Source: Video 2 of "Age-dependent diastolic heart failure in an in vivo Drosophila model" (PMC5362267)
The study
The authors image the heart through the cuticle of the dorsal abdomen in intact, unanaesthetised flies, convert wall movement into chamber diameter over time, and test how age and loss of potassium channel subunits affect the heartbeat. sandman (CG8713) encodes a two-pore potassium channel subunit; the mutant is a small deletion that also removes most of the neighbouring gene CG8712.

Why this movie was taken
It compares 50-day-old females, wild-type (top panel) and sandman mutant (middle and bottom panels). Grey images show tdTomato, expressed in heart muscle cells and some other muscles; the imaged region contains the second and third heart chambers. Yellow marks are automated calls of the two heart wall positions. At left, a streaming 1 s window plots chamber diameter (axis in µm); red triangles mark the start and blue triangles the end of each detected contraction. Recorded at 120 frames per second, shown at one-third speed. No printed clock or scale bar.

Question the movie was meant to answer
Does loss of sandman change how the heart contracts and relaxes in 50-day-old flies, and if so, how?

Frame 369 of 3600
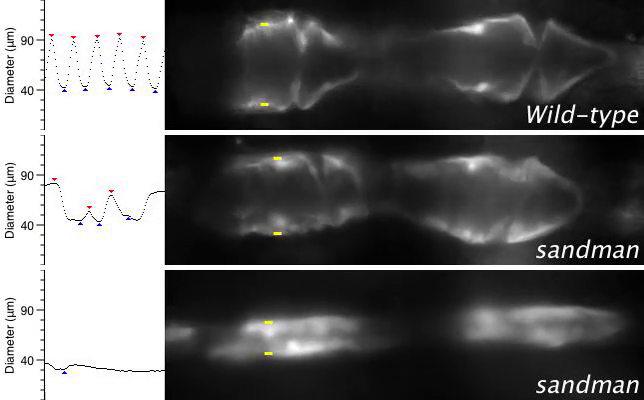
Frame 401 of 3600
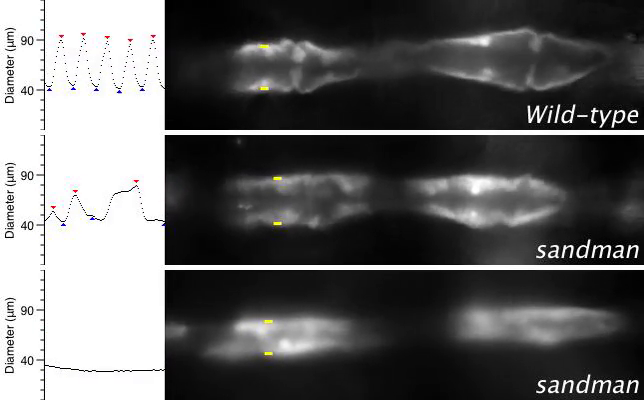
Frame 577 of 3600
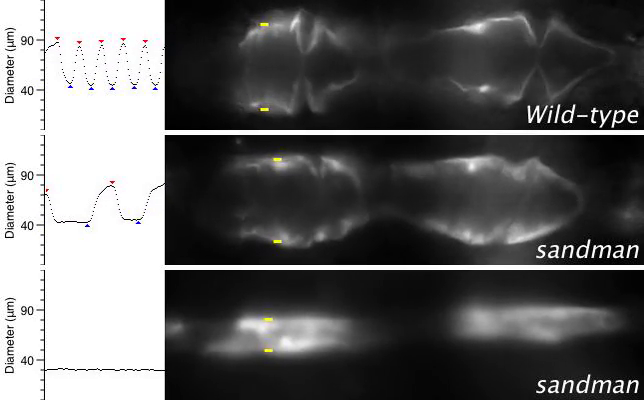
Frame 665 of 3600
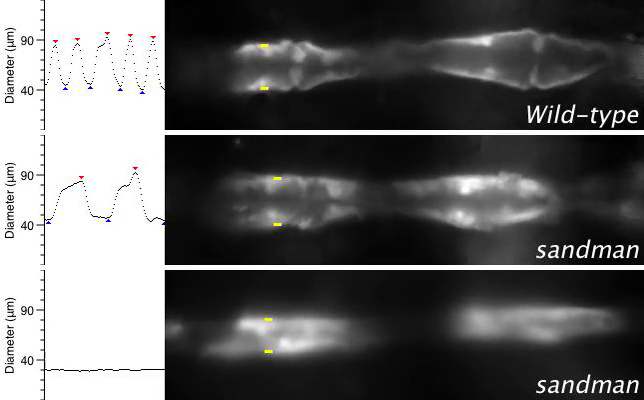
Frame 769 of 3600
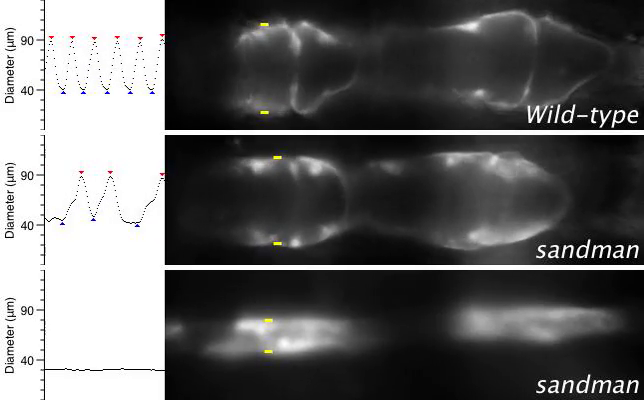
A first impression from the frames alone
Long holds contain small, sometimes growing oscillations, as if a faster rhythm continues beneath a failed relaxation. Seen: some holds are not flat. In the traces at 2977/2993 and at 3593 a faint bump near 46-48 µm is followed by a failed opening to about 54-55 µm and then by a full opening. Failed openings of similar size appear at 308, 1745, 3285 and 3449-3490. In the two clearest cases the bump-to-failed-peak spacing is roughly 0.15 s, not far from the wild-type beat period of about 0.17-0.2 s. Inference: the pacemaker may keep firing while the muscle stays depolarised or calcium-loaded, so each hold would be several fused beats rather than one long contraction. Growing plateau oscillations in voltage or calcium are an alternative. The notes mention re-excitation but not this graded sequence or its timing.

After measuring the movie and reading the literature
Mutant hearts make small, failed attempts to relax
In one aged sandman fly, 19 of about 93 openings of a heart chamber failed and the chamber closed again; they were mostly single and irregularly timed, and the wall movement shows no steady faster rhythm hidden in the long contractions.

First, what could not be tested: no voltage or calcium was recorded and only one mutant fly shows the pattern, so any cause is inferred.

The question was whether the long contractions of an aged sandman heart hide a faster beat. The plots scroll one pixel per recorded frame, so the 30 s diameter trace could be rebuilt; it agrees with the wall marks at r=0.998.

Failed openings are real. Of 93 to 94 openings, 19 stay below 60 µm. Ten reach 52 to 60 µm, with both walls moving outwards in all ten. The nine smaller bumps are less secure: both walls move outwards in two. Wild type has none in 147 beats; a young fly has one borderline case in 168. The reader's two sequences are in the trace, spaced 20 frames, 0.167 s.

Growth and rhythm fare worse. Thirteen of sixteen series have a single member. The three pairs all rise, which has a one in eight chance. Five of nine long holds have no counted bump. None of four interval sets clusters at multiples of a period near the wild-type beat, whereas a simulated skipped-beat clock would be obvious. The 5-6 Hz hump in hold spectra has the same shape in the quiet second mutant and is no evidence. An irregular pacemaker remains possible.

My preferred account, at about even odds, is weak relaxation cut off by the next contraction. Failed openings begin after the same delay as full ones but last 5 frames, not 19. Ten of 19 come 20-25 frames after the last peak, near the normal period of 23; nine do not. They also start more slowly than full ones, so truncation alone is insufficient.

The neighbouring chamber matters for the featured cases. Chamber 3 peaks at 4 of 19 small openings, no more than chance, but these include both sequences that suggested growth. At 3559 it opens widely while chamber 2 barely follows, so passive pull or failed spread is a live alternative there.

The paper shows a similar kymograph, pools weak contractions, and reports sarcomeres moving out of phase during long systoles. I found no analysis of these failed openings in the text read; Fig 4 and its supplements 2 and 3 were not opened. Action-potential bursts matching wall movements one-to-one are already known in fly KCNQ and hERG mutants. What is left is a modest case, in one fly.

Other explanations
1. A regular faster rhythm within each hold (first reader), about 10%. For: 10 of 19 spacings are 20-25 frames; pooled hold spectra have a broad 5-6 Hz maximum. Against: 0 of 4 interval sets quantise at 18-28 frames (all intervals R 0.21, p=0.19; contraction onsets 0.15, p=0.62; full-opening intervals 0.21, p=0.13; hold durations 0.15, p=0.94), whereas a simulated skipped-beat 23-frame clock gives about 0.67. 5 of 9 long holds have no counted bump. The quiet second mutant gives the same spectral shape at about 30 times lower power, so the shape is not evidence. Caveats: holds were cut at 50 µm, so the larger failed openings split them; the WT set itself did not pass this test (R 0.74, null 0.79), as it has almost no skipped beats; an irregular pacemaker, or beats moving no wall, cannot be excluded.
2. Early afterdepolarisations or growing voltage/calcium oscillation, about 20%. For: known in other fly potassium-channel mutants; 3 of 3 pairs rise. Against: 13 of 16 series are single. Overlaps the best explanation; untested.
3. Fluid pulse, passive pull or failed spread from chamber 3, about 15% as a general cause. Chamber 3 has a local width peak near 4 of 19 small openings (26% expected at random hold times, p=0.80), so it does not explain most. But the 4 (2911, 3141, 3539, 3559) include both the reader's sequences; chamber 3 reaches 63, 55 and 74 px while chamber 2 reaches 54.5, 46.5 and 54.4 µm at 2911, 3539, 3559. Chamber 1 is out of view.
4. Tracking or display error: rejected for the 10 failed openings; not excluded for some of the 9 bumps.

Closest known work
Nearest: PMC5459509 (Drosophila hERG/seizure and KCNQ mutants, 2017; opened, passages read). Same: fly hearts lacking a repolarising potassium channel fire action-potential bursts with early afterdepolarisations, and the peaks match wall movements 1:1, explaining fibrillatory contractions. This is the repeated-excitation idea with the voltage recorded. Differs: other channels; dissected, denervated hearts. PMC5362267 (source, opened): failed termination of systole and fibrillatory sarcomeres in sandman. Left as new: only counts and timing of failed openings in one intact sandman fly, and 7 of 74 chamber 3 openings occurring while chamber 2 stays below about 62 µm. PMC12812776 (Shaker) and PMC10984821 (slowpoke): search openings only, not opened.

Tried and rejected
Clock test on four interval sets with a simulated positive control: none. Hold spectra: 5-6 Hz hump also from the quiet mutant, discounted. First chamber-3 'rise' measure (37% of events against 50% of null times above 4 px) was biased by chamber 3 still falling from the last beat; replaced by a local-peak test, also null. Tall-beat effect on frequency: 33% vs 17%, p=0.12, not established. Not run: voltage or calcium, whole-heart imaging, Video 3 sarcomere rhythm, another sandman fly. Limits: 12 Hz filter, 1 µm plot step, chamber 3 at 50 ms sampling.

